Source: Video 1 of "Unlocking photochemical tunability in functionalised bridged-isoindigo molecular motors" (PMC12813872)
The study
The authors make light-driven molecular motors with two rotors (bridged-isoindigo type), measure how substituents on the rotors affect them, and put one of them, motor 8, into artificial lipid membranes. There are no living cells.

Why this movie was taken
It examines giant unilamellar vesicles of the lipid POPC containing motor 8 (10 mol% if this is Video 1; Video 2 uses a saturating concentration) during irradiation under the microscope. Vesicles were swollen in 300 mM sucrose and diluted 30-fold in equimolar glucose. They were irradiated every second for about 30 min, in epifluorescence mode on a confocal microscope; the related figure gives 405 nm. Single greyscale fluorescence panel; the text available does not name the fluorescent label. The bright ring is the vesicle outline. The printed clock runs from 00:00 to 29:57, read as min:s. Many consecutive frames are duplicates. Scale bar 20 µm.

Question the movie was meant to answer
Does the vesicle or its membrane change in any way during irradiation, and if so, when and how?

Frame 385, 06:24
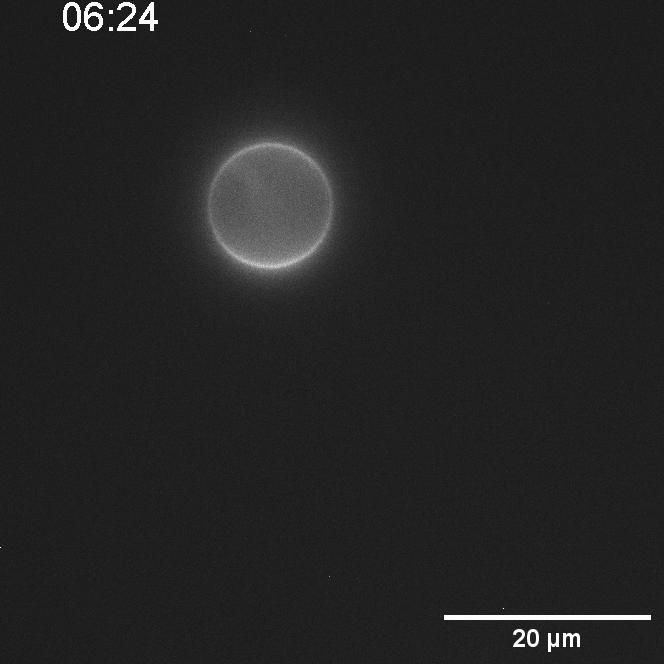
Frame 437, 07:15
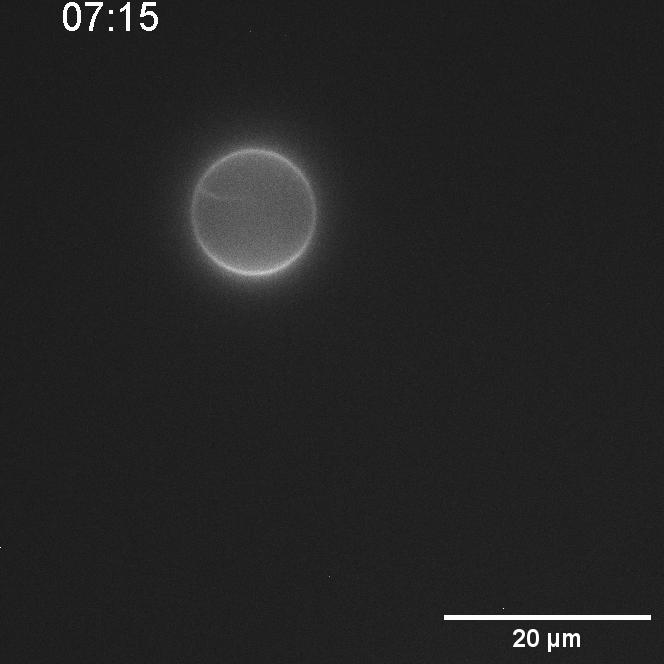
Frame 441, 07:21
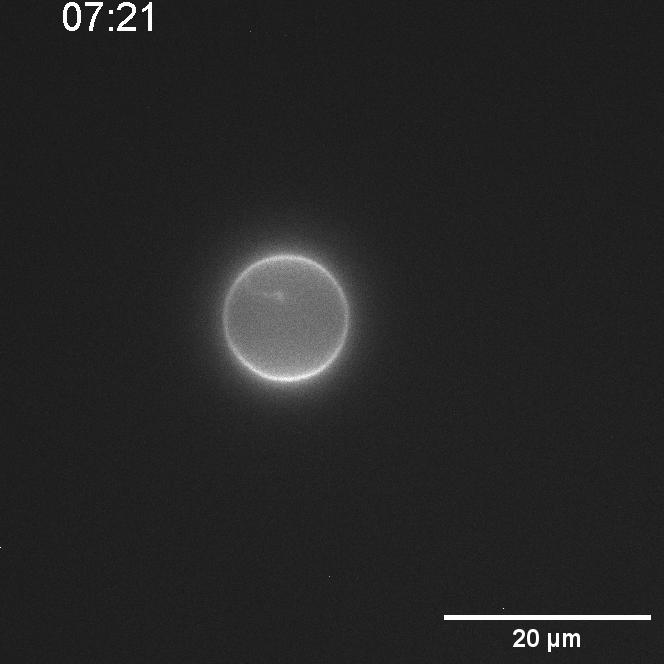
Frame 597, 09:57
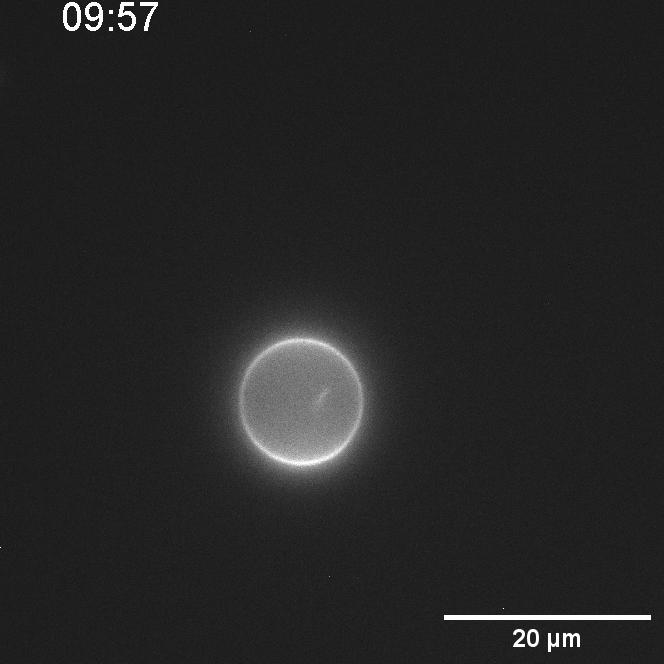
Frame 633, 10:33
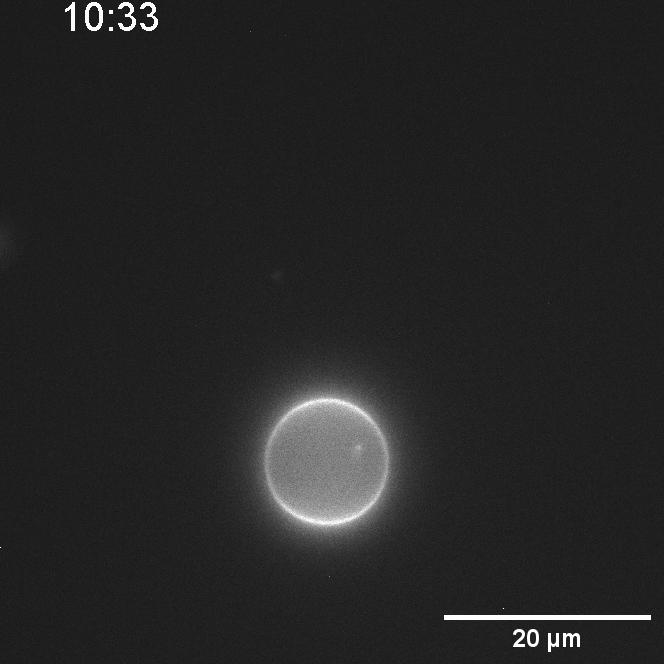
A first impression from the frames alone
Membrane undulations grow for about eleven minutes, then vanish within about 6 s as a second inward strand comes into view. Seen: the notes measure outline flicker rising from about 10 nm (around 03:00) to about 70 nm, with elongation up to 3.5% at 14:18. By 14:24 it is about 10 nm, with the rim equally sharp, and it stays there. A second strand shows from 14:27. Established: a floppy membrane whose preferred curvature favours tubulation can move area from undulations into tubes. Inference: slow area gain under light, then a threshold-like tubulation that restores tension. A rough area budget fits. A 6 µm tube of 0.04 µm radius holds about 1.5 µm², or 0.35% of the vesicle. That is the area a fluid bilayer of bending rigidity about 25 kT would give up from thermal undulations for a roughly tenfold tension rise. The background mentions no abrupt step. Motor action, photo-oxidation and slight water loss are not separated.

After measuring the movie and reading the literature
Lit vesicle loosens slowly, then snaps taut
Under light, one motor-loaded lipid bubble wobbles more and more for about eleven minutes, then becomes taut within about six seconds as a second membrane strand comes into view; 3 of 7 tracked bubbles in the companion movie also snap taut, but the cause is untested.

What cannot be tested comes first: there is no dark, motor-free or oxygen-scavenged vesicle and no 3D imaging, so neither the role of the motor nor conservation of membrane area can be checked.

The observation itself holds. The main vesicle's undulations rise from about 7 nm (mode 2) near 03:00 to about 45 nm by 13:00-14:20, in every mode from 2 to 7 and with two edge estimators. At 14:18 the outline deviates by 97 nm rms, at 14:21 by 55, at 14:24 by 6, the noise floor, where it stays. The radius stops jittering at the same moment, 23 to 2.4 nm. Brightness and position do not jump.

By eye one strand is present before, and a second appears at the lower rim from 14:27. Frames with two or more pieces go from 7/54 to 18/45, but total strand area hardly changes (175 to 184 px), and a strand previously out of focus cannot be excluded.

In the companion movie 3 of 7 tracked vesicles lose their flicker abruptly, at three different times, while others in the same frames stay floppy or quiet. That removes focus and exposure. The link to strands is less uniform. In V7 an inward spot appears in the very frame flicker falls. V2's strand grows modestly. V5 shows a longer loop by eye, but the automated area falls. V3, without much flicker, loses a 1% radius excess as a strand appears. Strands also increase without collapse in V2 (later), V4 and V5 (earlier), and V7's spot was largely gone by frames 106-146 while the vesicle stayed taut.

Area moving into inward tubes is still the best account of the main collapse, at about 0.65, but it is an inference from coincidence. A visible strand is not sufficient: the main vesicle carried one through eleven minutes of loosening, and V2 loosened again after its collapse, from 9 to about 60 nm. Swelling is the main rival, as the inside was 5% hyperosmotic and V2 and V5 have larger outlines afterwards. Four vesicles were floppy from the first frames, so part of the slack predates light.

The paper shows fluctuation at 13:05 and one then two strands, plots onset times only, and says magnitude was not considered. The collapse is not reported. The nearest opened paper, PMC10859933, describes osmotically deflated POPC vesicles that fluctuate and then smooth over tens of seconds as inward buds form. What remains new is the slow loading under light, the release within six seconds, and reloading in one vesicle. It is a new case of a known kind. Motor-free vesicles at matched dose and fast volumetric imaging would decide its cause.

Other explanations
1. Focus, exposure or tracking artefact: about 1%. Two edge estimators agree; brightness steady; other vesicles unchanged at each step.
2. Volume change (swelling, transient pore) rather than tube uptake: about 17%. For: inside prepared 5% hyperosmotic; outlines of V2 and V5 become about 1% larger after collapse. Against: in the main vesicle the step takes 6 s and the radius returns to its early value, not above it.
3. Adhesion or contact: about 10%. Main vesicle is isolated and keeps drifting. V2 and V3 are neighbours and change within 10-20 s of each other, so contact may matter for that pair.
4. Shedding or budding outward, or folds out of focus: about 7%. No departing bud seen at the step.
Separate question, the source of the slow growth: motor action, photo-oxidation of lipid or dye, or slight water loss cannot be told apart. V1, V2, V4 and V7 were floppy from the first frames, so some slack predates the light. PMC10625111 ascribes tubulation under long UV to photo-oxidation.

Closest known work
Nearest: PMC10859933 (passages opened). POPC vesicles deflated osmotically fluctuate vigorously, then the undulations iron out within tens of seconds as inward buds form. Same sequence; differs in trigger (osmotic, no light or motor), slower smoothing and spherical buds. New here: minutes-long growth under light, loss within 6 s, and one vesicle (V2) loosening again.
PMC6081385 (passages opened): charged vesicles with inward nanotubes look tense; after storage tubes go and flicker returns. No light, no abrupt step followed.
PMC6465328 (passages opened): review; spontaneous curvature generates tension and inward nanotubes on deflation.
PMC6096984 (passages opened): light-induced area increase and budding with an azobenzene; no timed flicker collapse in the passages read.
PMC10625111 (passages opened): azo-lipid area increase and tubulation; long-UV tubulation ascribed to photo-oxidation.
PMC11841041 (passages opened): motor-lipid vesicles explode without fluctuations.
PMC11187966 (not opened; abstract): light-increased area can be stored in nanotubes.

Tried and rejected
The first contour method gave spikes where the scale bar or small vesicles met the outline; replaced with local outlier rejection. First Video 2 tracking returned nothing; rebuilt. Helfrich fits for tension were inconsistent across modes. Rim width was too coarse. Flicker at 3 s lag was uncorrelated before the collapse, so relaxation times were not measurable. V8 poorly tracked and excluded. V5 and V6 after about frame 880 are disturbed by other bright objects; position jumps at 725-729 were not counted. My earlier reading that all Video 2 collapses come with strand growth was narrowed after the strand counter failed to support V5 and found strand increases without collapse in V2, V4 and V5.

